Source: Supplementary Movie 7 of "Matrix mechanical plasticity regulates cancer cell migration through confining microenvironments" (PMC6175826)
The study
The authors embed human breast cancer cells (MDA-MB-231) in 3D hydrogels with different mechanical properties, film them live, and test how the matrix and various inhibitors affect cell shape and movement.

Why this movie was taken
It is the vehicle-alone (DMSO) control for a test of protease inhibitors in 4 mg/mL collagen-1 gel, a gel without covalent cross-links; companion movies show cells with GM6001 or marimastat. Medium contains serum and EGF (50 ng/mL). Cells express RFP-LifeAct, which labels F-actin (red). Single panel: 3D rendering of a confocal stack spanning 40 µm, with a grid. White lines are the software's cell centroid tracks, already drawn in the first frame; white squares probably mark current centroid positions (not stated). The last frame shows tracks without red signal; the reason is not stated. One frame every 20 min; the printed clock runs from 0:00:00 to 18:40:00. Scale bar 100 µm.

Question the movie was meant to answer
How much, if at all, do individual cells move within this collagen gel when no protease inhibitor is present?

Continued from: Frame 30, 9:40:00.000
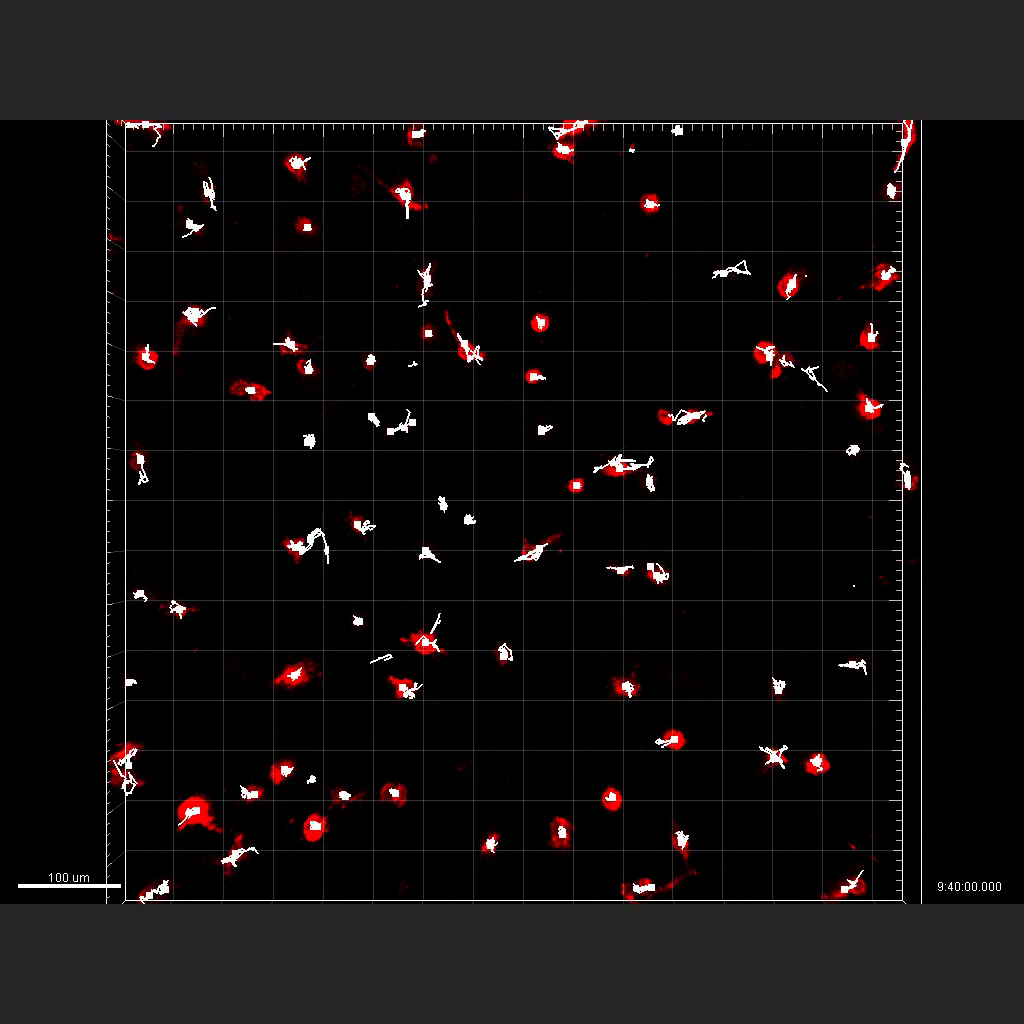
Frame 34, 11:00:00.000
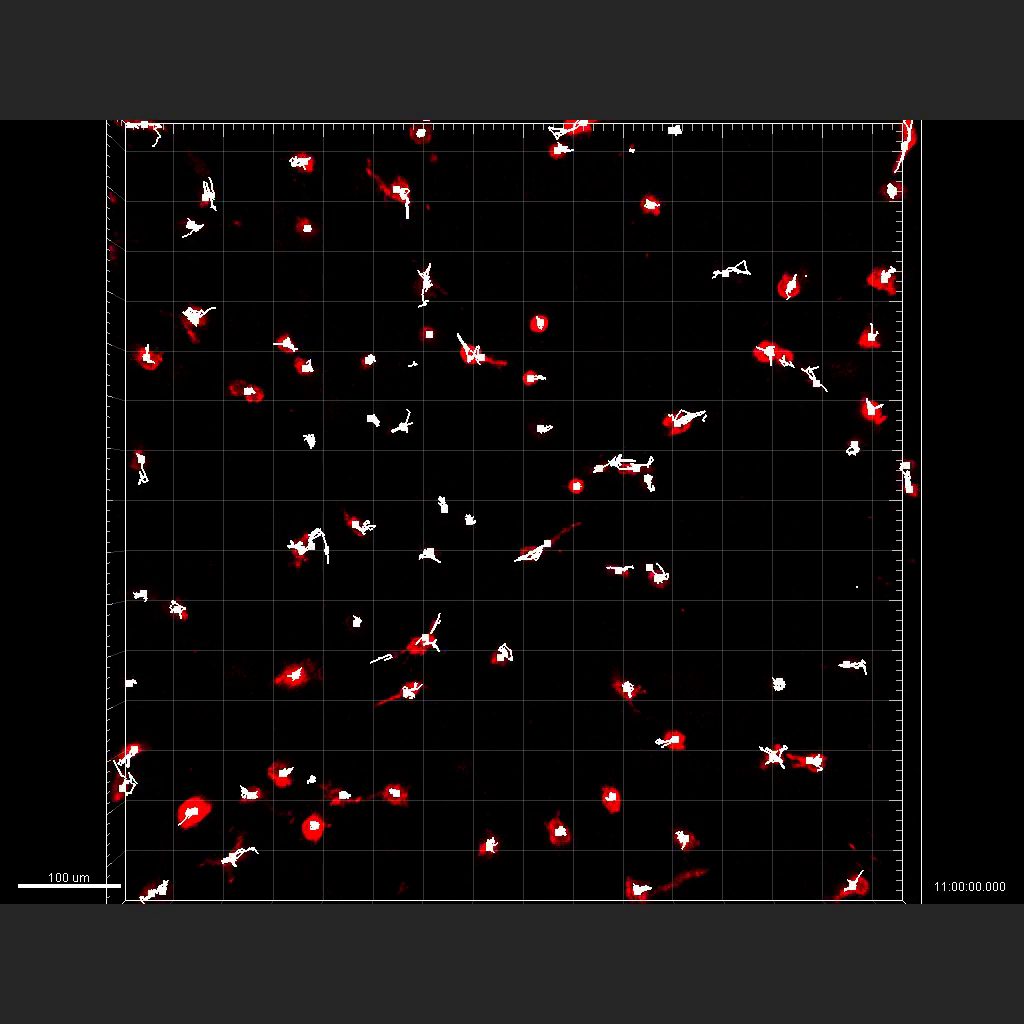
The cells keep reversing polarity without leaving their places, and even the newest fronts are often short-lived. The long spindle cell's new arm toward its neighbour is gone by 10:20, leaving a compact body. An upper-centre cell swaps its rear-facing process for an opposite one of about 40 µm, and the cell below it makes a similar reversal, with a centroid shift of roughly 20 µm.

The lower-central cell replaces its upper-left arm with a lower-left one while its centroid partly drifts back, so its earlier 14 µm shift was probably mostly actin redistribution rather than a lasting step. In contrast, the bottom-edge cell sustains and thickens a process of about 65 µm while its body stays put. Persistence of a protrusion is therefore not sufficient for travel. Two compact lower-left cells are now joined by a thin actin line.

Two neighbouring sites right of centre behave differently. The two masses that had drawn apart merge again by 11:00, which fits overlapping cells. Below and to their left, one dim mass resolves into two by 10:40, which lie about 35 µm apart by 11:00; overlap or division could both explain it.

At lower right, one cell's process appears and disappears within an hour as its neighbour extends an arm toward it. Contact is possible, but overlap in depth would look the same.

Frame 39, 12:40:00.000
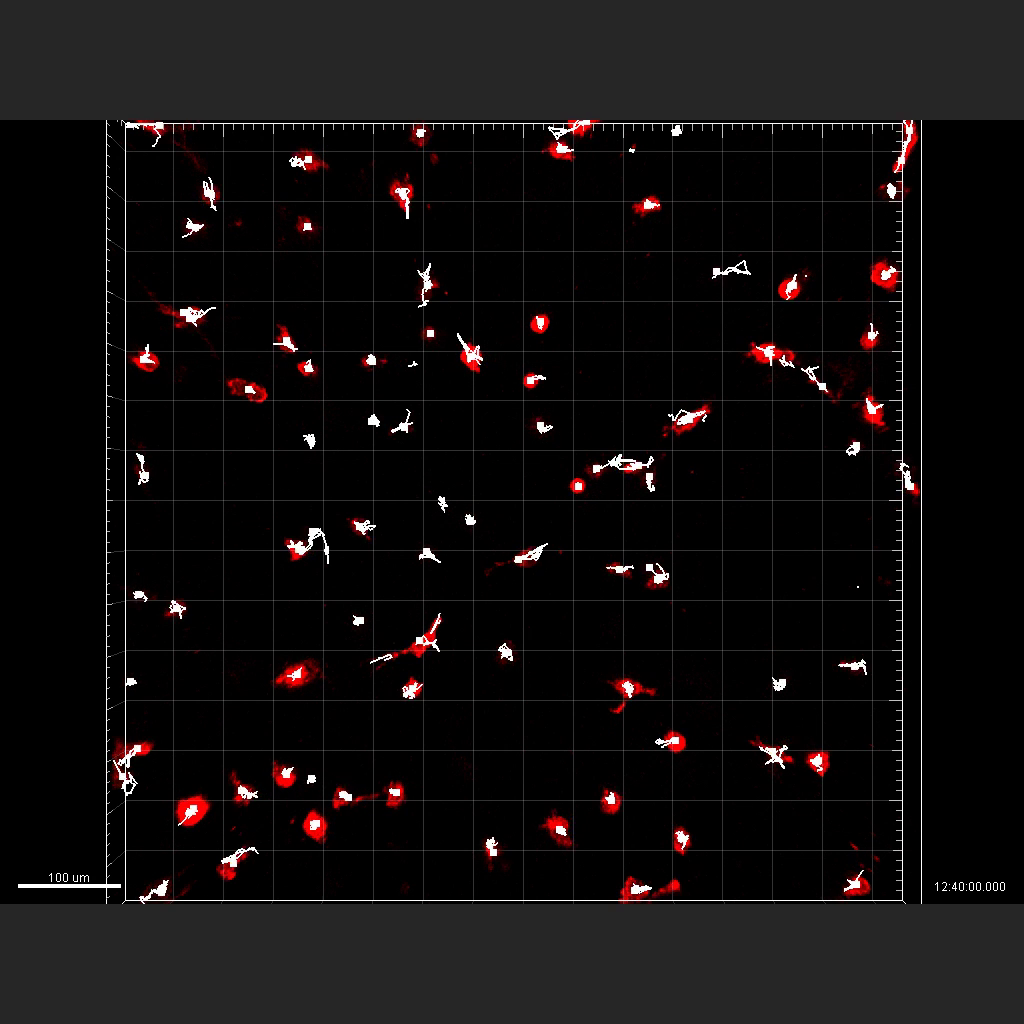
The cells keep swapping fronts without relocating, and even sustained protrusions end in withdrawal. The bottom-edge cell pulls its process back from about 65 to 40 µm between 12:20 and 12:40, leaving an actin-rich, blunt end while its body holds still. This fits a lost distal grip, with the tip rather than the body yielding.

A mid-field cell loses its process by 11:40 and sends one the opposite way by 12:40. Its centroid moves roughly 33 µm along that axis, probably mostly redistributed actin. Right of the lower centre, another cell converts a thin downward process into a thicker bent arm and adds a side arm, its body still in place. In the upper right, a thin process runs out some 50 µm from two bodies lying side by side, and neither has followed it yet.

At lower right, the arm between neighbours is gone by 12:00, so any contact was brief. The central cell stretches at both ends and carries two centroid markers at 12:00–12:20. Its actin is still continuous at 12:40, but the arm on one side has become as thick as a small body. One stretched cell, or two bodies beginning to part, would both look like this.

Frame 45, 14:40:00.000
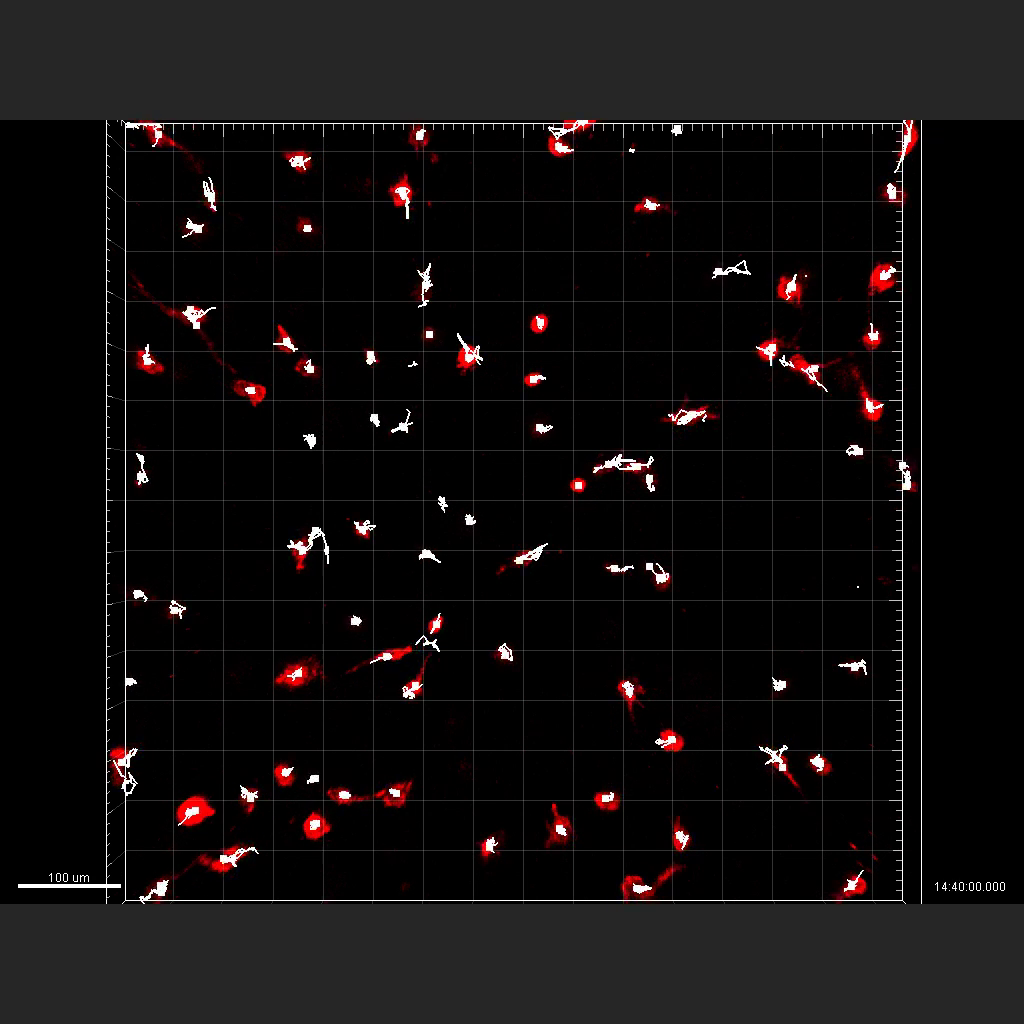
The cells still reach further than they travel, but two places now show bodies moving apart. In the centre, LifeAct resolves two bodies by 13:20, and they remain distinct, roughly 55 µm apart at 14:40. Two overlapping cells separating, or two daughters, are both possible: this cell was fully round at 8:00–8:20 and broad afterwards, and in other work over a quarter of these cells in 3D collagen divided without rounding [PMC4872764].

In the upper right, one of two adjoining bodies leaves its partner along the thin process it faced. Its bright part shifts about 15 µm between 12:40 and 14:00, and by 14:40 actin fills the near part of the process while the far tip is withdrawn. This is one of the clearest cases here of a body following its protrusion.

Elsewhere, the upper-left cell builds thin actin processes from both ends, and one reaches toward a neighbour about 90 µm away. Neither body follows, so this may be a shared fibril track or mutual probing. At lower right, a cell extends an upper-left process, is briefly bipolar at 14:00, then keeps only the opposite arm. Its centroid shifts about 15 µm, probably partly actin redistribution. The bottom-edge cell regrows a thin, bent arm in place of its blunt one, so withdrawal did not end its probing.

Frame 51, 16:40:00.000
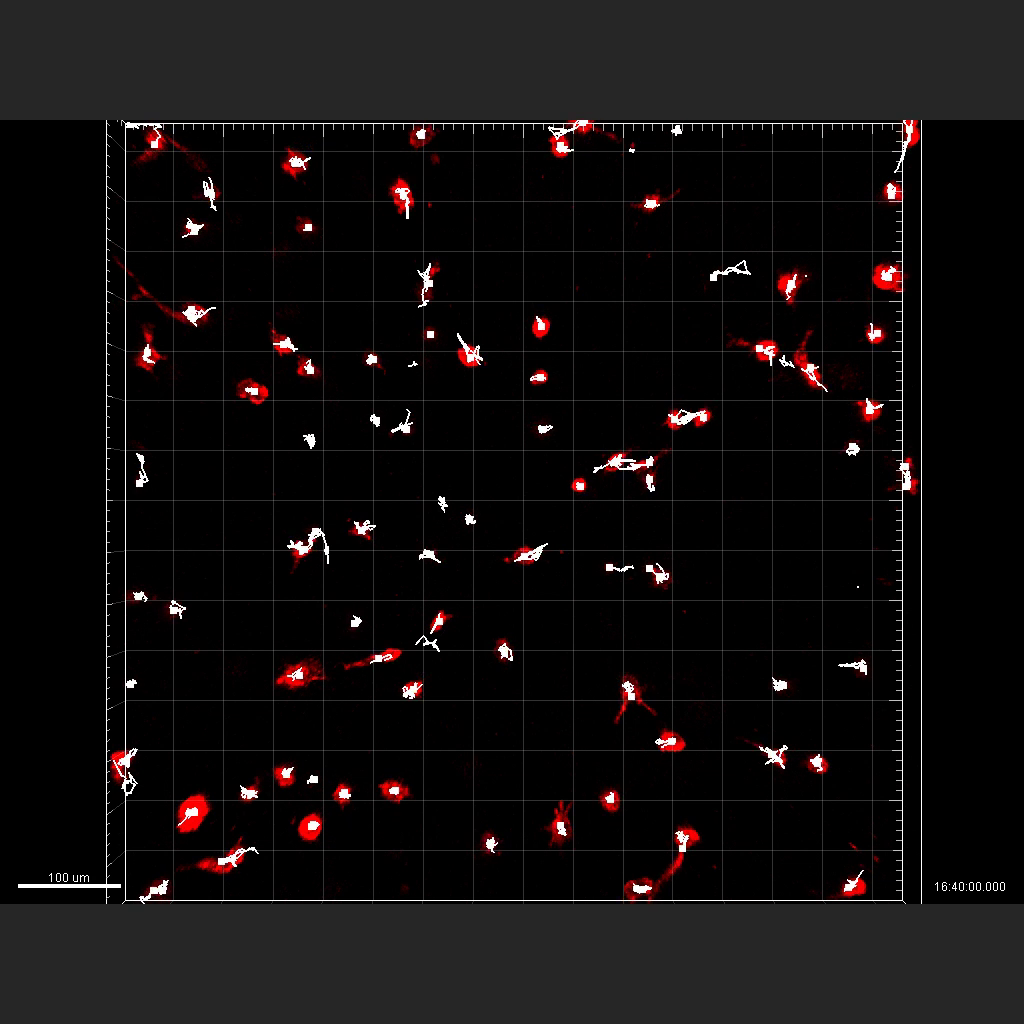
The cells are withdrawing many of the long processes that had linked them visually to neighbours, so those alignments did not become paths for travel. The upper-left cell's line toward the neighbour about 90 µm away shortens to a blunt stub by about 16:00, leaving the neighbour compact while the opposite process persists. Two lower-left cells also lose the actin bridge between them, after some five hours, and round up in place. At the right edge, one cell's arm thickens by 15:20 and is gone by 15:40, probably pulled back after its grip failed.

The bottom-edge cell does the reverse: its arm grows into a long curve that meets the signal of the cell above, though contact in depth is uncertain and its body stays put. A lower right-centre cell forks its downward process, testing two directions from one body. In the upper right, the body that had moved off becomes two-lobed, one round lobe carrying a new process and one elongated lobe lying along the old one.

Right of centre, an elongated cell withdraws a transient upward process, and LifeAct then resolves two compact masses about 29 µm apart. The same site also showed two masses at 9:40–10:20, so two overlapping cells moving apart again is more likely than a fresh division, though neither is proven.

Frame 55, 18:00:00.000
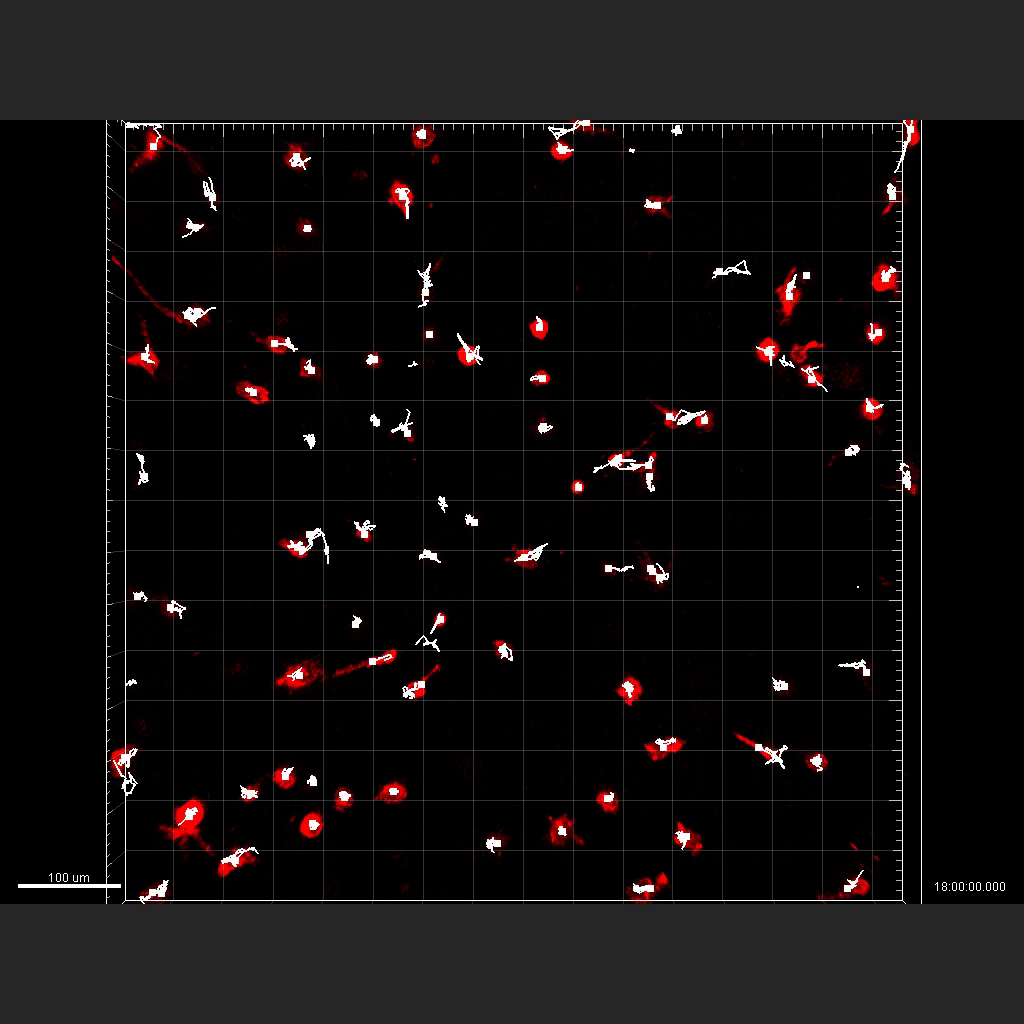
The cells are still swapping fronts in place, and the reach that looked most like a lasting link has failed. The bottom-edge cell draws its curved arm away from the cell above by about 17:00 and ends with a short blunt stub, so any contact was temporary. The forked cell loses one branch by 17:20, then the other, and is rounded by 18:00; testing two directions settled on neither.

Rounding is just as reversible. The large rounded lower-left cell puts out broad, ragged actin protrusions from 17:00 and reaches toward its neighbour, which draws in its own side arm, yet its body hardly moves. At lower right, a cell thickens its upper-left process as its centroid shifts about 15 µm that way, probably mostly redistributed actin.

In the upper right, the two lobes are separate by 17:20: a round body with a thick process, and a compact one about 30 µm away, lying some 35 µm from where the moving body began. The two masses right of centre also remain resolved, about 34 µm apart, and one grows its own process. Both sites therefore now hold distinct bodies, but whether any of them are daughters of one division is unclear.

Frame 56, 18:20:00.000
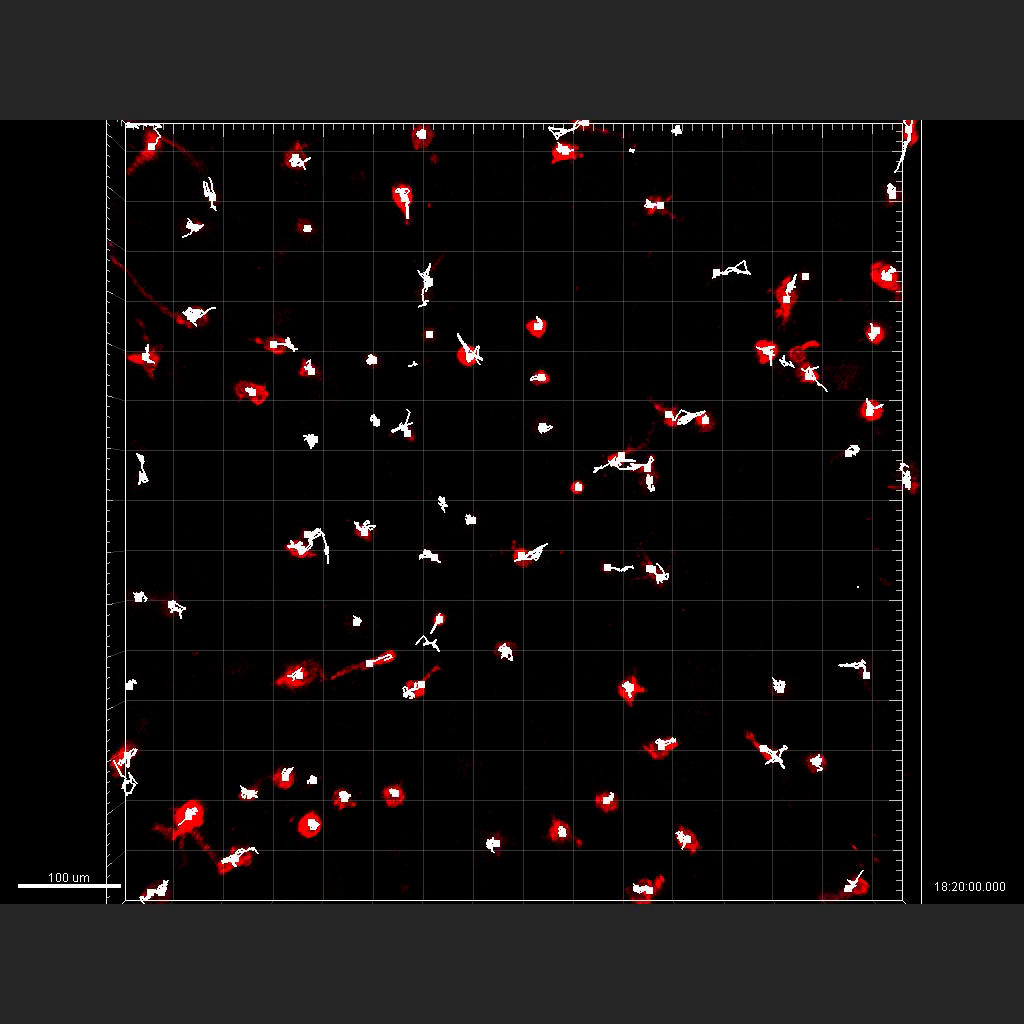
The cells switch between rounded and protrusive states within a single 20-minute step, while nearly all bodies hold their places. The top-edge cell spreads from a rounded outline into a broad, angular one, and a rounded cell in the lower right-centre puts out several short actin-rich points. This fits local actin assembly pushing past the contractile cortex. A lower-central cell does the opposite, losing most of its ragged edge and rounding up, and a cell near the upper right edge loses its downward process.

At lower right, the recently thickened upper-left process shortens by roughly 10 µm and the centroid slips back about 6 µm with it, supporting actin redistribution rather than a step. The large lower-left cell's arm now meets its neighbour's LifeAct signal, but contact in depth is unproven and neither body follows. The two masses right of centre stay about 36 µm apart, so their separation is holding.

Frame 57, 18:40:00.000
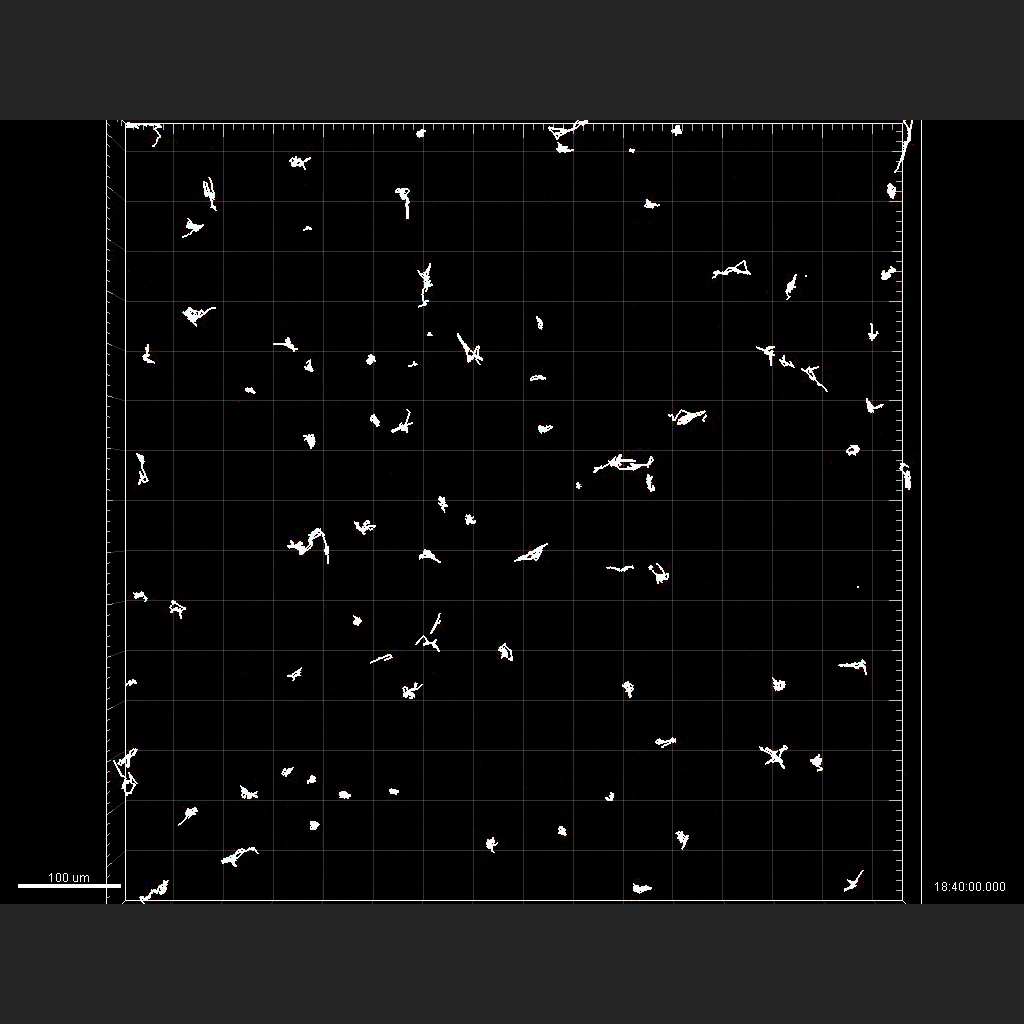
The cells' behaviour cannot be read in this last step: LifeAct signal and the current-position markers vanish across the whole field at once. Simultaneous death or actin loss would not do this so uniformly, and the companion GM6001 and marimastat movies end in the same bare-track frame, so the image data for this time point are probably missing.

The bare tracks do summarise the population. Most cells leave compact tangles about 10–25 µm across, and only a few tracks span roughly 40–60 µm, often doubling back. Even these may overstate migration. The longest line, about 63 µm right of centre, joins the traces of neighbouring bodies, and part of the upper-right trace follows a process tip before any body moved there. Actin redistribution adds further wandering, and movement in depth is not resolved.

Over nearly 19 hours without a protease inhibitor, these cells therefore probe actively but mostly stay local; only a few bodies clearly left their sites. Probably they rarely turn protrusion into sustained traction through the collagen. Whether MMPs support even this movement needs comparison with the inhibitor movies.

